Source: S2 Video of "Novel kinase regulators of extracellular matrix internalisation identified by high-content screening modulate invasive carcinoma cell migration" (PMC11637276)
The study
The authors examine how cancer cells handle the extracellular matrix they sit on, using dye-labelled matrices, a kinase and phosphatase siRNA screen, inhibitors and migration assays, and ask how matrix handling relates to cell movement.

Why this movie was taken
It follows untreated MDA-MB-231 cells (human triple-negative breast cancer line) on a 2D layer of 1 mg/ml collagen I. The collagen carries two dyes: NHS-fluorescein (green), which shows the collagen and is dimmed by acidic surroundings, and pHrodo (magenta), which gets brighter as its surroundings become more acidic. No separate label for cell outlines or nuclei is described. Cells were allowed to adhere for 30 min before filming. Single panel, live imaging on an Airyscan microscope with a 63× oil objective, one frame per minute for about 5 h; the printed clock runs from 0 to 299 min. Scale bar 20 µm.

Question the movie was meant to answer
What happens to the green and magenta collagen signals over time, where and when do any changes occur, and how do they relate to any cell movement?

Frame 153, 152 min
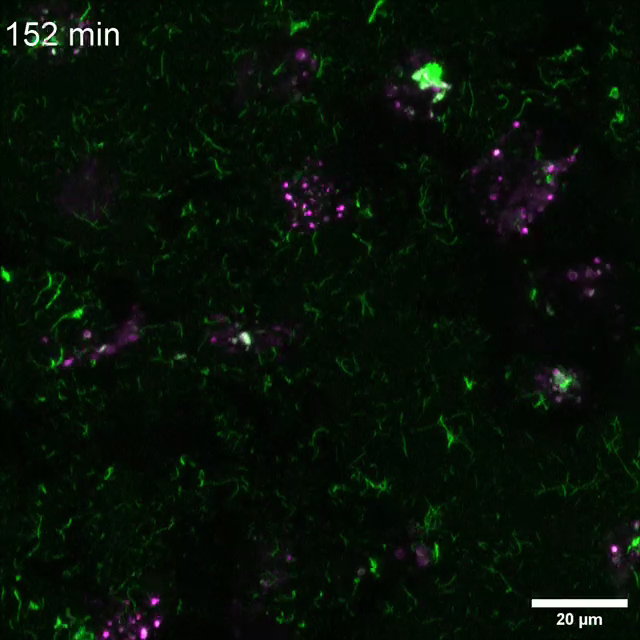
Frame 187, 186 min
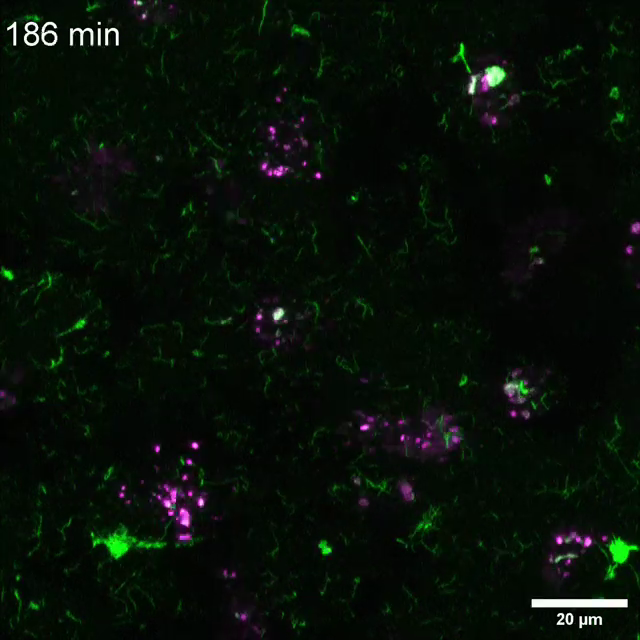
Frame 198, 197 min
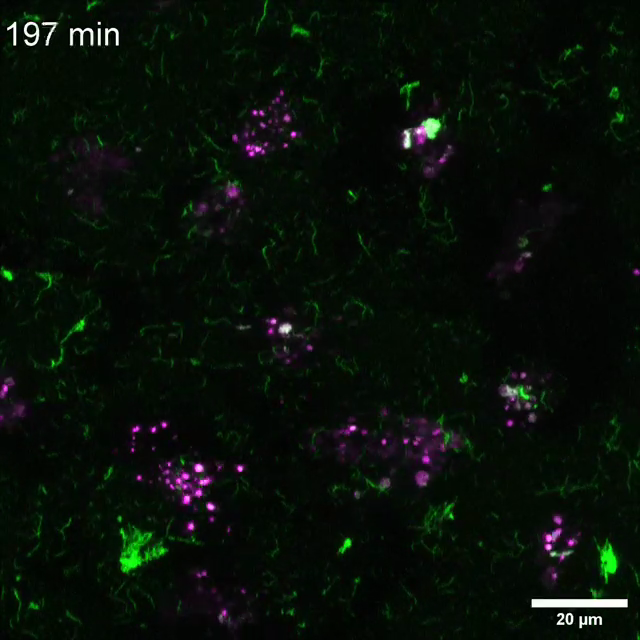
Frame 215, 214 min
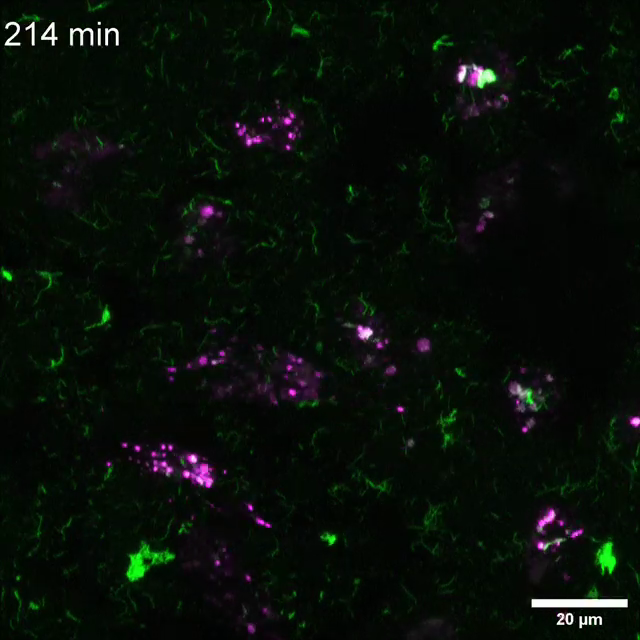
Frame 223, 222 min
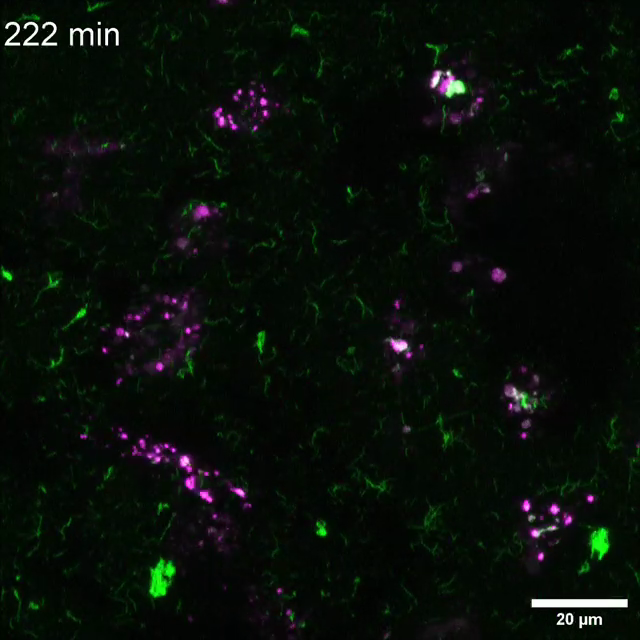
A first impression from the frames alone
Gathered collagen waits over an hour, then the whole clump acidifies within tens of minutes. Seen: both clumps are towed fluorescein-bright for over an hour. pHrodo then rises across the whole clump while its area falls. My notes record a pHrodo-to-fluorescein ratio of 0.09 to 0.68 in the lower-left clump between 235 and 254 min. Known: pHrodo brightens in acid. Inference: a discrete gate, such as sealing of a large engulfing membrane, separates hoarding from digestion. Gradual delivery by many small vesicles would look patchy.

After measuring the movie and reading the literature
Some gathered collagen clumps turn acidic after delay
In one film of breast cancer cells, two of five tracked collagen clumps stayed non-acidic for over an hour and then turned acidic over tens of minutes, but only one did so evenly all over, and the authors have already published that event as a close-up movie.

What cannot be tested comes first: there is no membrane, lysosome or outside-quencher signal, so neither closure of a membrane nor its timing is seen.

What is seen: cells rake green collagen into compact clumps. Of five clumps followed for over an hour, two waited over an hour at baseline and then acidified. The lower clump waited about 77 min, then took about 45 min to go from 10 to 90%. The lower-left clump stayed at baseline from about 160 to 235 min and then rose with a sharp onset and a 12 min time constant. The other three differ. The lower-right clump stayed neutral for over two hours, the upper clump rose in stages without a shown hour-long wait, and the right-hand clump, already partly acidic when first tracked, rose slowly over hours.

"The whole clump at once" holds for one of three tested. The lower-left clump's thirds rise together; in the lower clump the edge beside acidic spots leads by more than ten minutes; in the upper clump acidic and neutral parts coexist for half an hour. The flat lower-right clump and steady sharpness argue against focus or bleaching, and a 3.8-fold rise in total pHrodo while green halved argues against shrinkage.

Waiting is not one thing either. The lower-left clump began near a vesicle-rich cell that moved away, and it acidified roughly 20-35 min after a faint neighbour arrived. The lower clump, in contrast, seems to travel with one cell, mostly trailing behind its haze, which keeps true hoarding possible.

The simplest account, inferred, is that clumps ride outside or in open folds and acidify once enclosed. Macrophages can acidify aggregates in nearly sealed, still open compartments, and that fits the one-sided rises. Hoarding inside the cell is less likely, since bead acidification in epithelial cells follows uptake by about four minutes, but it is not excluded.

The source paper already shows the clearest event: S1 Video and S1E Fig are a crop of this same lower-left clump (match 0.963), described as acidification in about 12 min. Fig 5a even shows the lower clump green at 42 and 85 min and whitish later, unremarked. What is left as new is the wait and the differences among clumps, from five clumps in one film: detail on a known process.

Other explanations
(a) Nearly sealed but surface-connected acid compartment (about 20%). For: edge-led lower clump, patchy upper clump; known for LDL aggregates in macrophages (PMC4813320). Against: even rise of the lower-left clump and its transport with the cell afterwards. Untested: needs a sealing probe.
(b) Clump already inside and held neutral, then a later maturation step, true hoarding (about 20%, raised after the check). For: the lower clump travels with what looks like one cell for about 70 min, and the lower-right clump keeps a cell with acidic vesicles within about 10 um for about 100 min without acidifying. Against: the lower-left clump changes neighbours while waiting; bead acidification in epithelial cells follows internalisation by about 4 min (PMC2699028).
(c) Focus, bleaching, bleed-through or compaction (under 5%). Against: flat lower-right clump, steady sharpness, 3.8-fold integrated pHrodo rise while green halves.
(d) Gradual delivery by small vesicles. Disfavoured for lower-left; not excluded for lower and upper; it fits the slow right-hand clump.

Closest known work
Nearest opened: PMC11637276 (source). Same cells, same film, same lower-left clump and its acidification. Left as new: the preceding neutral wait (2 of 5 clumps) and the clump-to-clump differences.
PMC2699028 (opened at passages): InlA-coated beads in MDCK and Caco-2 cells; acidification 3.5-4 min after internalisation, lysosome fusion 74-120 min after. Same: discrete acidification after uptake by non-phagocytes. Differs: closure measured, uniform beads.
PMC4813320 (opened at passages): macrophages acidify sub-regions of LDL aggregates in surface-connected compartments. Same: patchy acidification of large aggregates. Differs: cell, cargo, connection to outside tested.
PMC7744523 (abstract only): loss of F-actin around the phagosome needed for lysosome fusion; a possible gate, untested here.
PMC10791009 (abstract only): macropinocytosis-dependent ECM uptake and lysosomal degradation in breast cancer cells.

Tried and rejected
First two tracking runs lost clumps through wrong seeds and small search radius. Upper-clump jumps after 205 min are segmentation switches between sub-clumps and were not fitted. Reading the lower clump's 116 min step as whole-clump onset was dropped: it is the top edge. S1 Video as an independent repeat was rejected: same clump. My first draft counted four clumps; a census of all green objects over 6 um2 added the right-hand clump, which goes against the claim, and a left-edge bundle seen for only 34 min, not counted. My first draft placed hoarding at 10%; the co-travel check raised it to 20%. Searches for delayed acidification of gathered collagen gave no direct match, but cover only titles and abstracts of open papers.

